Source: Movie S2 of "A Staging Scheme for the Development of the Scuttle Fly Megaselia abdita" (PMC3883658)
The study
The authors describe the life cycle and embryonic development of Megaselia abdita, a non-drosophilid fly, using live imaging and fixed, stained embryos. They aim to build a staging scheme that can be compared with that of Drosophila melanogaster.

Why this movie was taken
It is part of the basic description of early embryogenesis, covering the blastoderm stage, and was used for timing early events. It shows one dechorionated embryo, with no treatment described, under 10S voltalef oil at 25°C. Imaging is transmitted-light differential interference contrast (DIC) with a 20× objective; there is no fluorescent marker, and grey levels reflect optical contrast only. Single panel, lateral view, anterior to the left, dorsal up. The printed clock runs from 35 to about 227.6 min; it appears to be time after egg laying, though the caption does not say so. Distinct images are about 30 s apart (inferred from the clock and frame count). Scale bar 100 µm, shown in the first frame.

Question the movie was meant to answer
What visible changes occur in the early embryo, where, and when?

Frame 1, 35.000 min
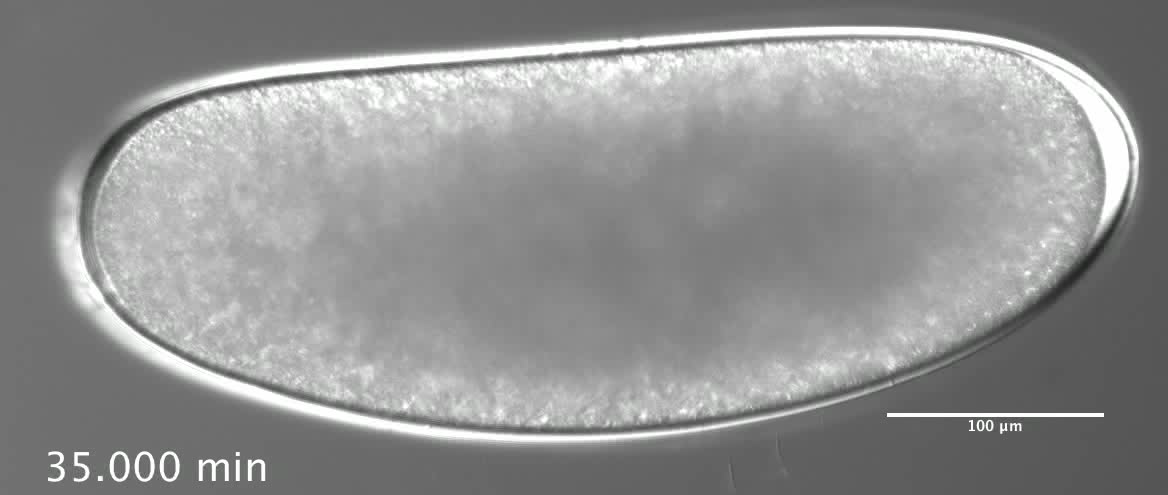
The embryo is still a single large cell, a syncytium in which nuclei divide without cytokinesis. From *Drosophila* and other flies, we expect rapid, near-synchronous mitoses deep in the yolk, driven by maternal cyclins and stored RNAs. Microtubules and actomyosin then spread the nuclei and carry most of them to the cortex. Nuclei reaching the posterior germ plasm form pole cells, the germline precursors; the rest populate a syncytial blastoderm, which membrane growing inward between the nuclei later divides into an epithelium. The movie asks when each step becomes visible in *Megaselia*, so that its timetable can be compared with *Drosophila*'s.

At 35 min the embryo appears to be in early cleavage, before the blastoderm. Yolk and lipid inclusions, which scatter light, make the periphery granular and the thick centre opaque, and reach almost to the surface, leaving little clear periplasm. No nuclei, buds or cell outlines are visible at the cortex, so the dividing nuclei are probably still inside, hidden by yolk; their cycle cannot be read here. At the posterior pole the egg surface has a smooth contour and lies away from the vitelline envelope, leaving a fluid-filled perivitelline space. Cortical contraction probably opened this gap, although one frame cannot show that. No pole cells occupy it yet.

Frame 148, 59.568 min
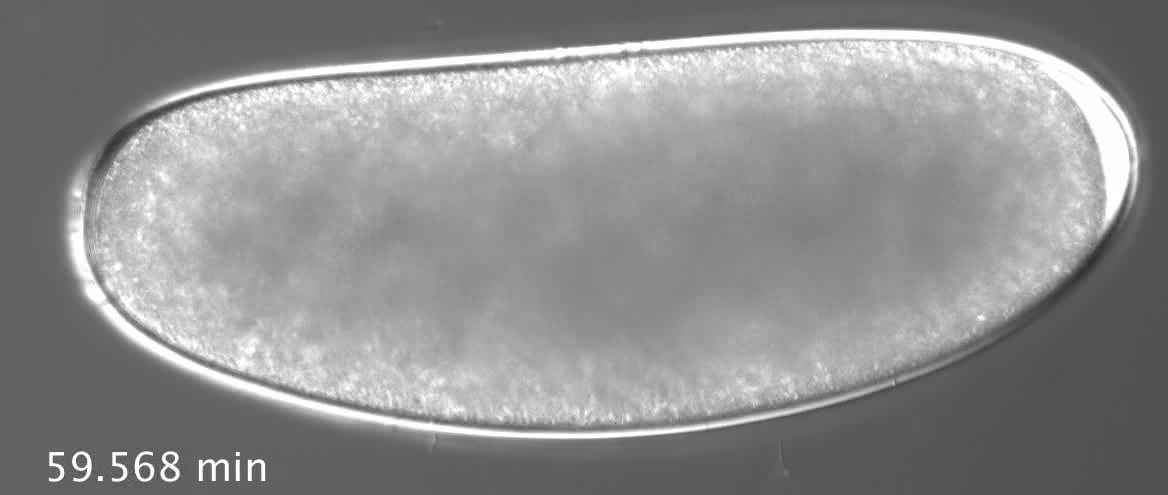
The embryo remains a cleavage-stage syncytium, and its cortex and yolk now move in rhythmic, opposed flows. In pulses near 37, 46 and 56 min, cortical inclusions on both the dorsal and ventral sides converge on mid-egg, while the core streams outward toward both poles, at up to about 7 µm/min; between pulses both layers drift partly back. The return is smaller than the outflow, so the opaque core gains ground toward the anterior and lies along most of the egg by 59.6 min. A focus shift in the first minutes overlaps the first pulse.

Opposed flow at cortex and core rules out simple yolk settling and points to a contracting cortex that drives the interior. In *Drosophila*, cortical contraction toward mid-egg, strongest in cycles 4-6, drives the flow that spreads nuclei along the axis (PMC10645513). The roughly 10-min rhythm here matches the published length of early *Megaselia* cycles (PMC4423355), so each pulse probably belongs to one nuclear cycle, although neither nuclei nor myosin are visible.

The anterior surface draws back slightly around these pulses. The posterior space keeps about the same width and contains no pole buds, and no broad clear periplasm or furrows appear.

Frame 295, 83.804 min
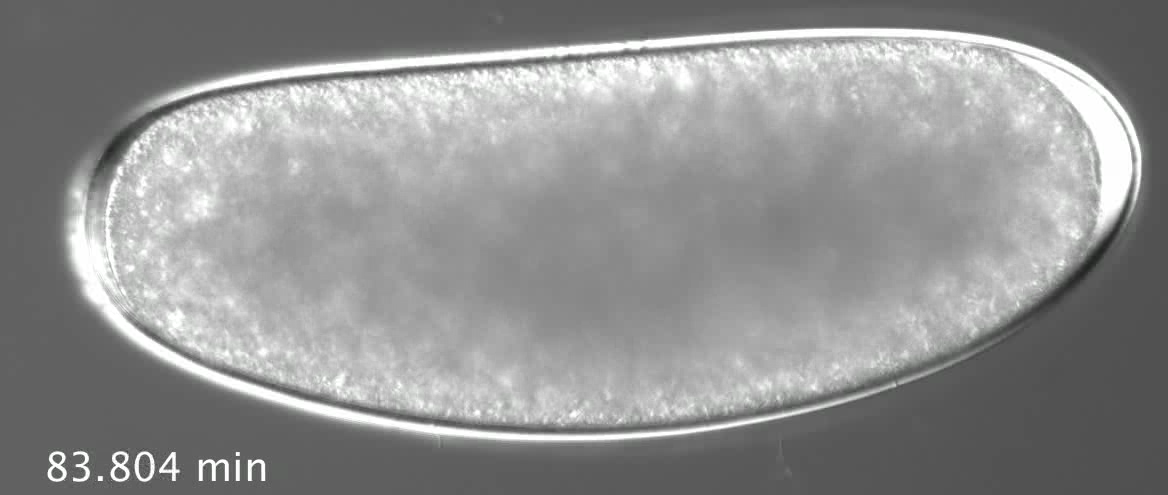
The embryo now pulls its anterior end back from the vitelline envelope. The anterior surface lies close to the envelope until about 71 min; retraction then starts and the gap widens through 83.8 min to about 10 µm. The posterior surface also recedes by a few micrometres, and its space spreads dorsally, while the flanks stay against the envelope. Retraction at both poles supports cortical contraction. *Drosophila* retracts similarly during cleavage, giving a comparable staging landmark. Actomyosin tension probably shortens the egg, but loss of fluid into the perivitelline space could contribute; DIC cannot separate the two.

The opposed cortical and yolk flows continue every 9-10 min, with weaker outward pulses near 66 and 75 min and returns near 70 and 78 min, but outflow and return now nearly balance and the core gains little more ground. In *Drosophila*, too, these flows become much smaller from cycle 7, once nuclei are spread along the axis (PMC10645513), so axial spreading is probably ending here. Inclusions still crowd most of the cortex, and neither nuclei nor convincing pole buds appear, so nuclear arrival at the surface is not yet visible.

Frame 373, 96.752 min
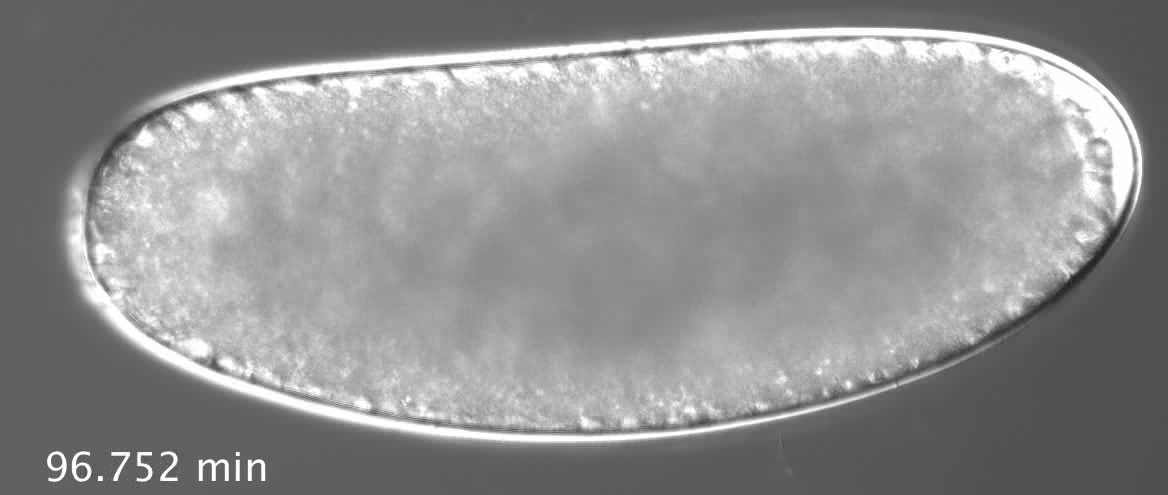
The embryo is becoming a syncytial blastoderm as nuclei, each with its island of cytoplasm, apparently reach the cortex. Peripheral inclusions first form streaks perpendicular to the surface, clearest dorsally at 88.1 min. By 92.4 min they are gathered into spaced clusters with clearer domes between them, around much of the periphery. The nuclei are not resolved, but this pattern suggests that astral microtubules are clearing yolk around each one, while centrosome-organised actin raises the membrane into buds.

At the posterior pole, the first rounded buds push into the perivitelline space at 90-91 min, slightly before domes are clear at the anterior pole, and persist. They are probably pole buds enclosing germ plasm, but separation into pole cells is not yet clear.

The anterior surface refills its perivitelline gap between about 90.5 and 92.5 min, as domes rise there, so the retraction was temporary, favouring relaxation of cortical tension over lasting fluid loss. Anterior bulges then flatten by 96.8 min, while the core again draws inward, perhaps as the nuclei enter mitosis, as somatic buds do in *Drosophila*.

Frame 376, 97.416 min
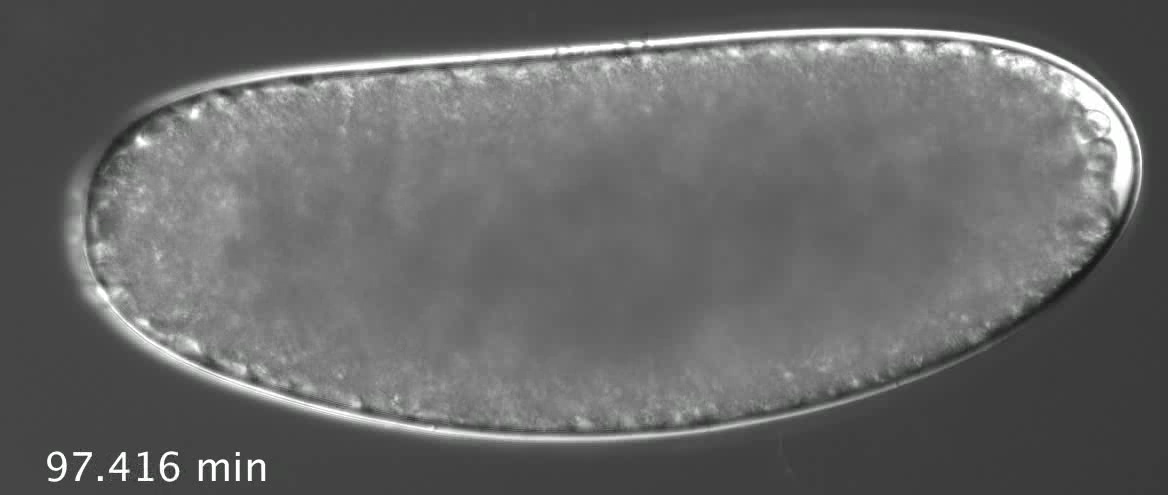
The embryo changes little in these 40 seconds and remains an early syncytial blastoderm. The pole buds are the exception. At the posterior pole, a dorsal bud beside an already visible one stands out as a separate, rounded profile by 97.1 min, and looks slightly fuller and more sharply outlined by 97.4 min. Part of this clarity is optical, since the whole field, background included, dims after the first frame and removes glare from the perivitelline space. The last change occurs at steady brightness, so some real rounding is likely. In *Drosophila*, actomyosin constricts the base of such buds to pinch off pole cells. Here the bases still appear joined to the egg, so completed separation cannot be claimed.

Elsewhere, the inclusion clusters keep their positions, and the anterior surface stays smooth against the envelope. The cortex therefore shows no new round of budding, which fits the suggested mitotic flattening but does not prove it, because neither spindles nor chromosomes are resolved.

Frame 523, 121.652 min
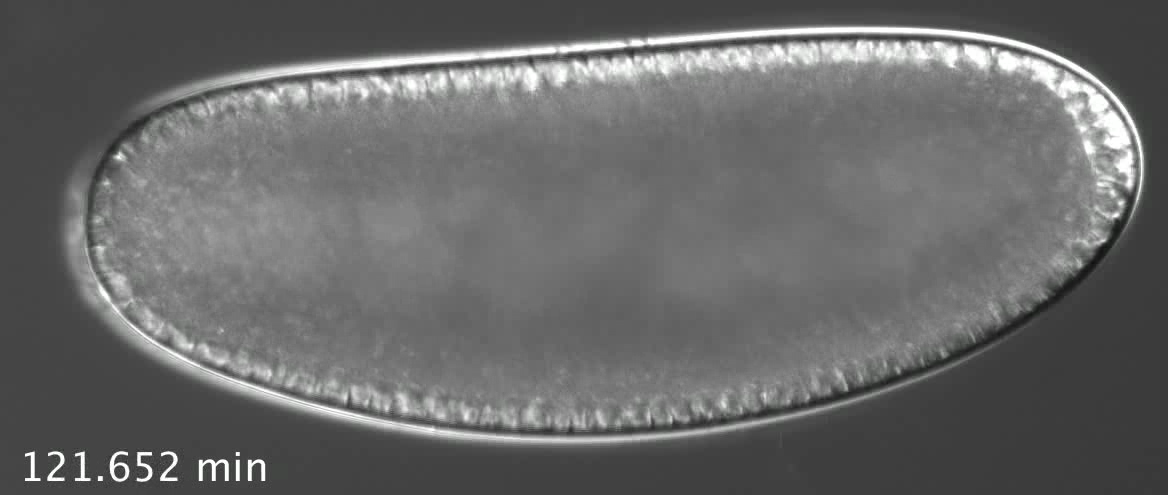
The embryo is packing its cortex with more nuclei by continued division, while the germline separates at the posterior pole. Cortical units re-form by about 100 min and sharpen by 105 min, flatten at 110-112 min, then return from 114 min, more closely spaced and in a deeper, more continuous layer of periplasm. Mean spacing along the dorsal side falls from roughly 11 to 9 µm. This rise and fall fits buds that form in interphase and flatten in mitosis. The two flattenings, near 98 and 111 min, are about 13 min apart, close to a published *Megaselia* blastoderm cycle (PMC4423355). Chromosomes are unresolved.

The whole egg still moves with this rhythm. As the units flatten near 109.5 min, cortical material slides poleward and the core draws inward; by 112 min both flows reverse, as expected if the cortex relaxes and then contracts again around mitotic exit. No advancing furrow front is visible, so cellularization has not clearly begun.

At the posterior pole, the few buds give way to a cap of rounded profiles, bounded inwardly by a sharp line against the yolk from about 113 min. These are now probably separate pole cells, although their bases are not all resolved. The cap and underlying egg largely fill the perivitelline gap.

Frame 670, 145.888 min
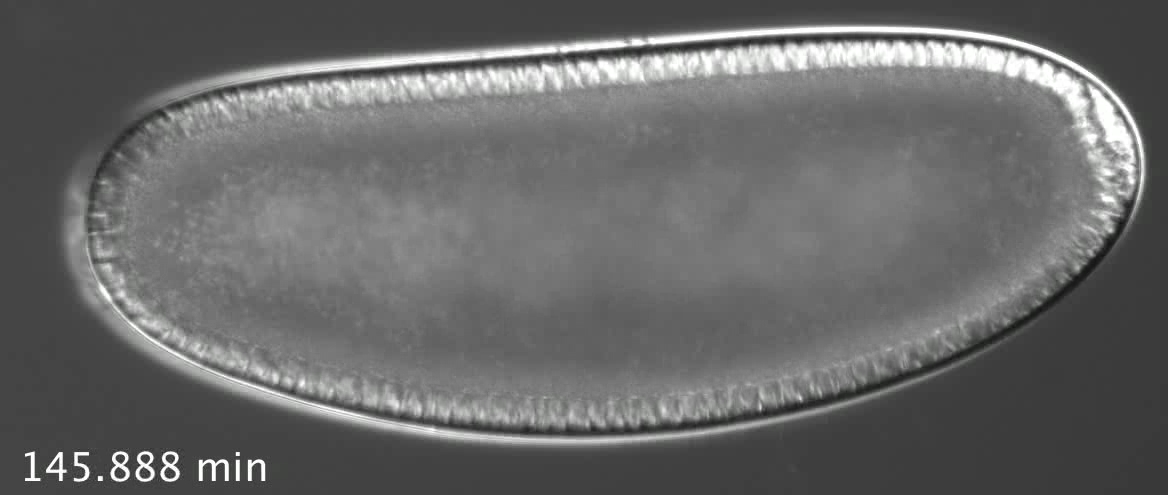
The embryo passes through another apparent syncytial mitosis and then enters its longest interphase so far. The cortical units flatten and blur at 125-128 min, about 16 min after the previous flattening, as the periplasm thins, and the core again moves inward and then strongly outward. The units return by 130-132 min as smaller, more closely spaced profiles, roughly 8 µm apart dorsally, consistent with another nuclear doubling. They then lengthen steadily into a palisade, with a smooth inner boundary by 145.9 min, clearest dorsally.

If the first cortical units mark cycle 10, as in *Drosophila*, this is the interphase of cycle 13, which lasts about 23 min in *Megaselia* against 14 for cycle 12 (PMC4423355). One more syncytial division would then be due before the prolonged interphase of cellularization. The lengthening palisade may include deep but temporary furrows between nuclei, while the boundary may mark nuclear bases or the yolk edge, so it cannot be read as cellularization.

At the posterior, pole cells form a compact cluster on the dorsal side of the pole. From about 138 min a separate layer of somatic units becomes clear beneath them, strengthening the case that the germline has separated from the syncytium.

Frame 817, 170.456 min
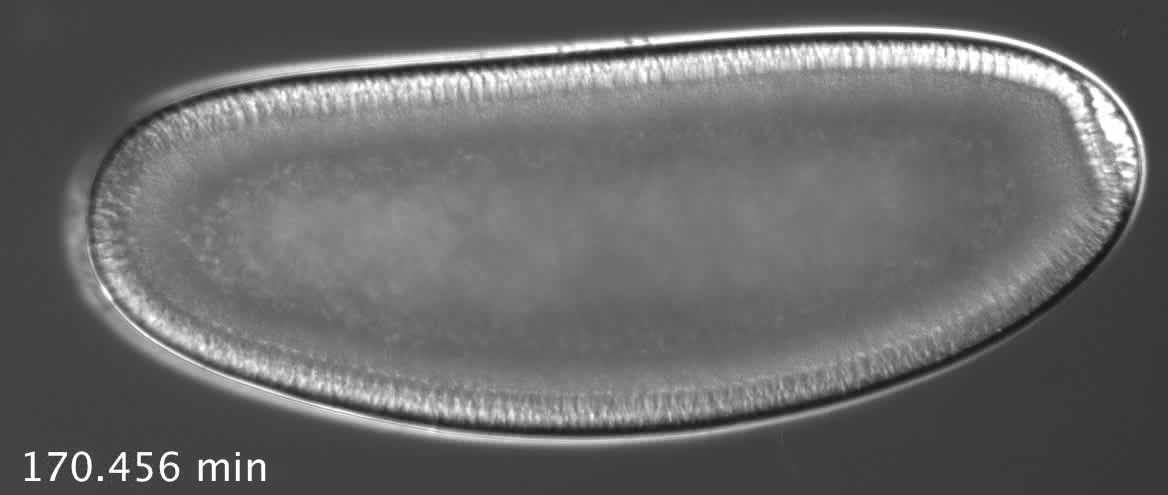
The embryo goes through one more syncytial mitosis and only then enters the long interphase. The palisade loses its sharp inner edge and blurs from about 149 min, and is a thin, indistinct rim at 152-154 min. It returns from about 155-158 min as narrower, closer-packed units, roughly 7 µm apart dorsally, consistent with another nuclear doubling. The core draws inward near 150.5 min and surges outward at 153-155 min, so the flow rhythm again marks the division. About 25 min separate this flattening from the last, close to the 23 min published for cycle 13 in *Megaselia* (PMC4423355). This is therefore probably the division into cycle 14, though chromosomes are unresolved.

From 158-162 min the units persist and slowly lengthen, clearest dorsally, and the large yolk flows stop. Microtubules are probably elongating the nuclei, while a finely granular, yolk-poor zone lies beneath them. Membrane may be growing inward between nuclei, but no furrow front can be identified.

At the posterior pole, the pole cells stay outside as a dorsally placed cap. Beneath them the somatic layer straightens into a flat, oblique plate, sharply delimited by 166-170 min; pressure from the confined pole cells could flatten it, but this is a guess.

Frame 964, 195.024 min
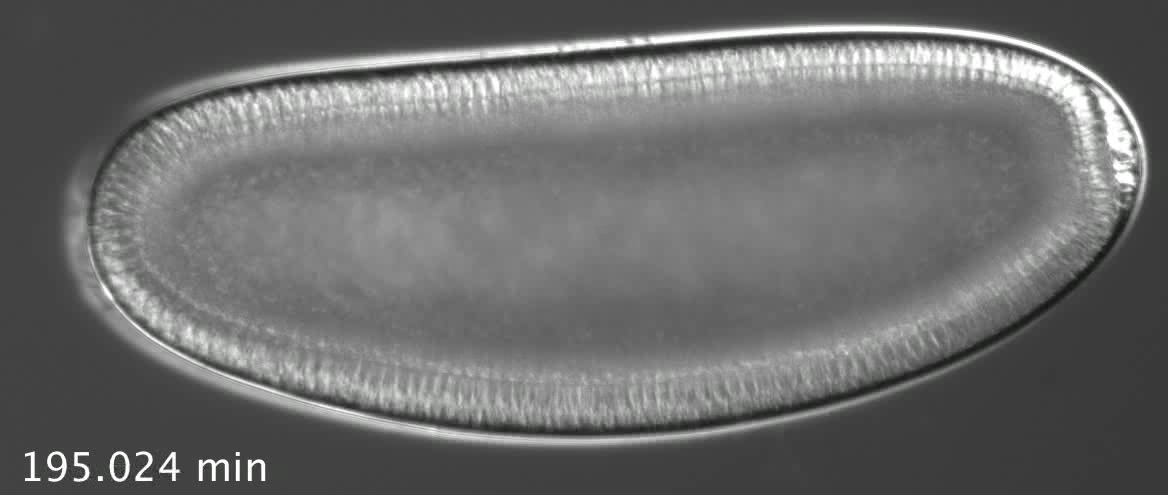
The embryo is now cellularizing: membrane is growing inward between the cortical nuclei to turn the syncytium into an epithelium. The units persist without flattening for more than 30 minutes after the last apparent mitosis, which supports a prolonged interphase, and they lengthen gradually all around the periphery. On the dorsal side a fine line parallel to the surface becomes traceable at 186-190 min, about 8 µm below the cell apices, and deepens slowly to about 11 µm by 195 min, with the columns continuing below it. It is probably the furrow front. On the ventral side a similar but fainter line lies deeper, at about 18 µm by 195 min, so cellularization is further advanced ventrally; a separate row of granules at the base of the ventral columns is not this front.

In *Drosophila*, the front carries actomyosin, and vesicle delivery and unfolding of surface membrane feed its growth; a slow phase precedes a faster one. The slow dorsal advance fits the first. The front could have advanced unseen earlier, so its appearance does not date the onset. The cells probably remain open to the yolk basally.

At the posterior pole, the somatic layer also deepens beneath the pole cells, which stay outside as a dorsally placed cap. No gastrulation movement is visible yet.

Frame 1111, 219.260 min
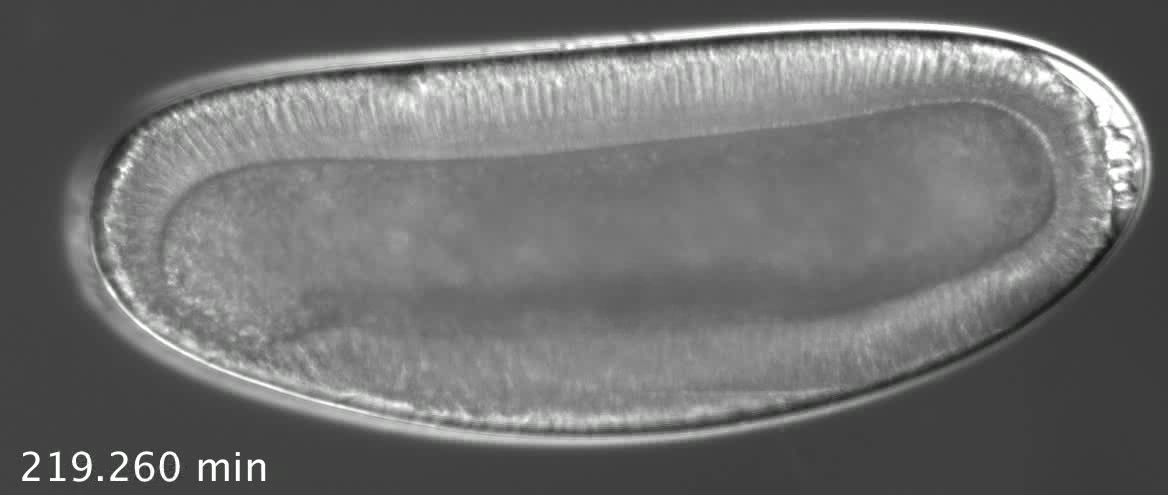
The embryo drives its furrow front to full depth and starts gastrulating before that advance is finished everywhere. Dorsally the front speeds from about 0.6 µm/min before 195 min to about 1.3 µm/min at 203-215 min, reaching some 27 µm by 209 and 38 µm by 218 min, and is still advancing at 219 min. Ventrally it gets there first, slowing near 35 µm by about 209 min. The acceleration resembles *Drosophila*'s fast phase. A sharp line bounds the columnar epithelium around most of the yolk by 211 min, but DIC does not show whether each cell has closed basally.

Tissue movements overlap this growth. A small dorsal notch appears about a third of the way back from the anterior by 211 min and persists, probably the cephalic furrow, which *Megaselia* is known to form (PMC12527943). From about 213-215 min the ventral epithelium, the first to reach full depth, draws away from the envelope and its inner face bulges into the yolk. This is probably ventral furrow formation, which in *Drosophila* is driven by apical actomyosin constriction of prospective mesoderm, though the furrow itself is not seen end-on.

At the posterior, space opens dorsal to the pole cells, which remain outside on the flattened plate. They have not clearly moved dorsally, so germband extension is not evident.

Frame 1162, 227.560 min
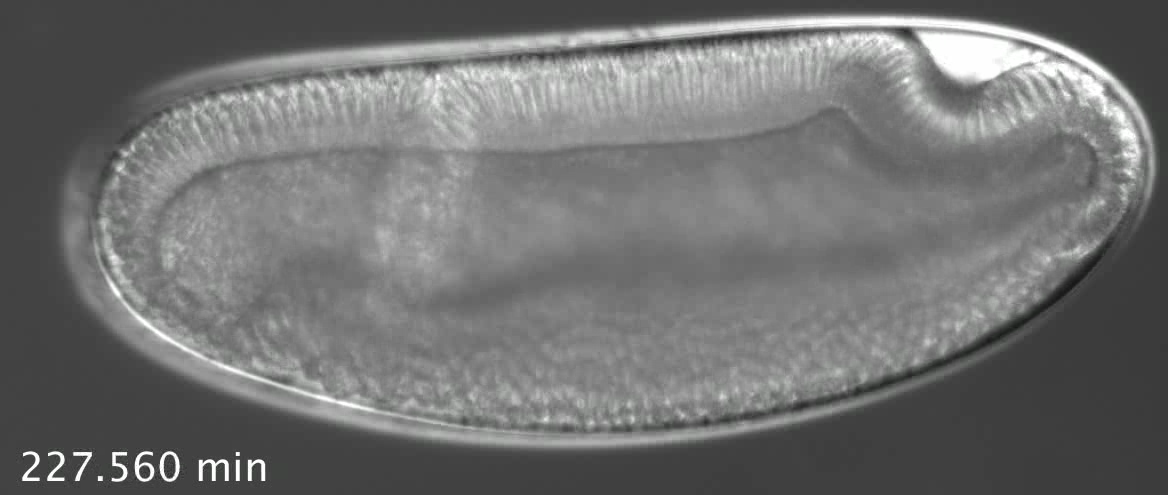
The embryo is now in active gastrulation, with its posterior end reorganising fastest. The dorsal epithelium just ahead of the pole flattens by 222 min, turns concave by 223.6 min and folds deeply into the yolk by 225 min, then narrows more slowly. Meanwhile the pole cells begin to travel: from 223 to 225 min their cluster slides dorsally around the pole by roughly 30 µm and is squeezed into a thin strip between the envelope and the somatic epithelium on the fold's posterior shoulder, where single cells can no longer be resolved. They are not seen inside the fold.

Tilting of the pole-cell plate and its movement dorsally fit the start of amnioproctodeal (posterior midgut) invagination and germband extension, whose published onset in *Megaselia* is 225 min after egg laying (PMC6231767). In *Drosophila*, Rho-driven apical actomyosin constriction bends the midgut tissue; because this fold forms ahead of the pole cells, buckling of dorsal epithelium pushed by the moving plate could also contribute.

Ventrally, the gap under the envelope closes while a small cleft shifts toward the posterior pole and surface cells come into view. This fits mesoderm internalisation finishing from front to back. The anterior dorsal notch extends as a lateral band of tilting cells, strengthening its identification as the cephalic furrow.

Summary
The embryo begins as a syncytium whose unseen nuclei divide within yolk, then becomes an epithelium that folds. From 35 to 60 min three opposed flow pulses, about 10 min apart, carry cortical material toward mid-egg and the core toward both poles; the core ends nearer the anterior. The pulses then weaken, while the anterior end retracts at about 72-86 min and refills by 92.5 min, probably through a change in cortical tension. Nuclei apparently reach the cortex at 88-92 min, when cortical units appear, and pole buds form at 90-91 min. These become a separate-looking cap by about 113 min.

The cortical units flatten and return more closely spaced in repeated cycles, with yolk flows in step, as expected for syncytial mitoses with actin-dependent budding. After the last return, at 155-158 min, they persist and lengthen. A probable furrow front is traceable dorsally from 186-190 min and lies deeper ventrally. It speeds up after about 197 min and stops advancing fast at about 209 min ventrally and 219 min dorsally. Gastrulation overlaps: a probable cephalic furrow by 211 min, ventral movement from 213-215 min, and a deep posterior dorsal fold by 225 min, as pole cells slide dorsally.

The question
The movie answers partly. It clearly places and times opposed cortex-core flow (35-60 min, then around each cycle to 155 min), cortical budding (around much of the periphery, 88-97 min), pole-bud appearance (posterior, 90-91 min), palisade lengthening (158-195 min), visible furrow advance (186-219 min) and posterior dorsal folding (222-227.6 min). The 96.752, 121.652, 195.024 and 227.560 min frames show four of these states. Mitoses are inferred from cortical flattening, because chromosomes are unresolved. Nuclear migration, cellularization onset, basal closure, ventral furrow geometry and the pole cells' final position remain unclear. The times describe one embryo and match age only if the clock counts from egg laying; the published onset of *Megaselia* germband extension, 225 min after egg laying (PMC6231767), supports that.

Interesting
1. Apparent mitotic flattenings near 98, 111, 127 and 152 min are about 13, 16 and 25 min apart, after flow pulses about 10 min apart. This resembles the published lengthening of *Megaselia* cycles 11-13 (11, 14 and 23 min; PMC4423355). Cycles may slow as the nuclear-to-cytoplasmic ratio rises and Chk1 signalling increases, as in *Drosophila*. The slowing is clear; its cause is not tested. Histone-GFP imaging would count cycles; Chk1 knockdown would test the control.

2. Cortex and core move in opposite directions in each pulse, so contraction of the cortex toward mid-egg probably drives the yolk, as in *Drosophila* (PMC10645513). The slower anterior retraction may reflect sustained tension on top of this rhythm. The motions are clear; myosin's role is a guess. Myosin and nuclear imaging, with Rho-kinase inhibition, could test it and separate tension from fluid exchange.

3. The furrow front is about 7 µm deeper ventrally than dorsally at 195 min and finishes about 10 min sooner, and the ventral epithelium then moves as the dorsal front is still advancing. Ventral patterning may speed membrane growth, so that prospective mesoderm is ready to fold first. The lead is measured at mid-egg in one embryo; its cause is a guess. Membrane imaging in dorsalized and ventralized embryos would test it.

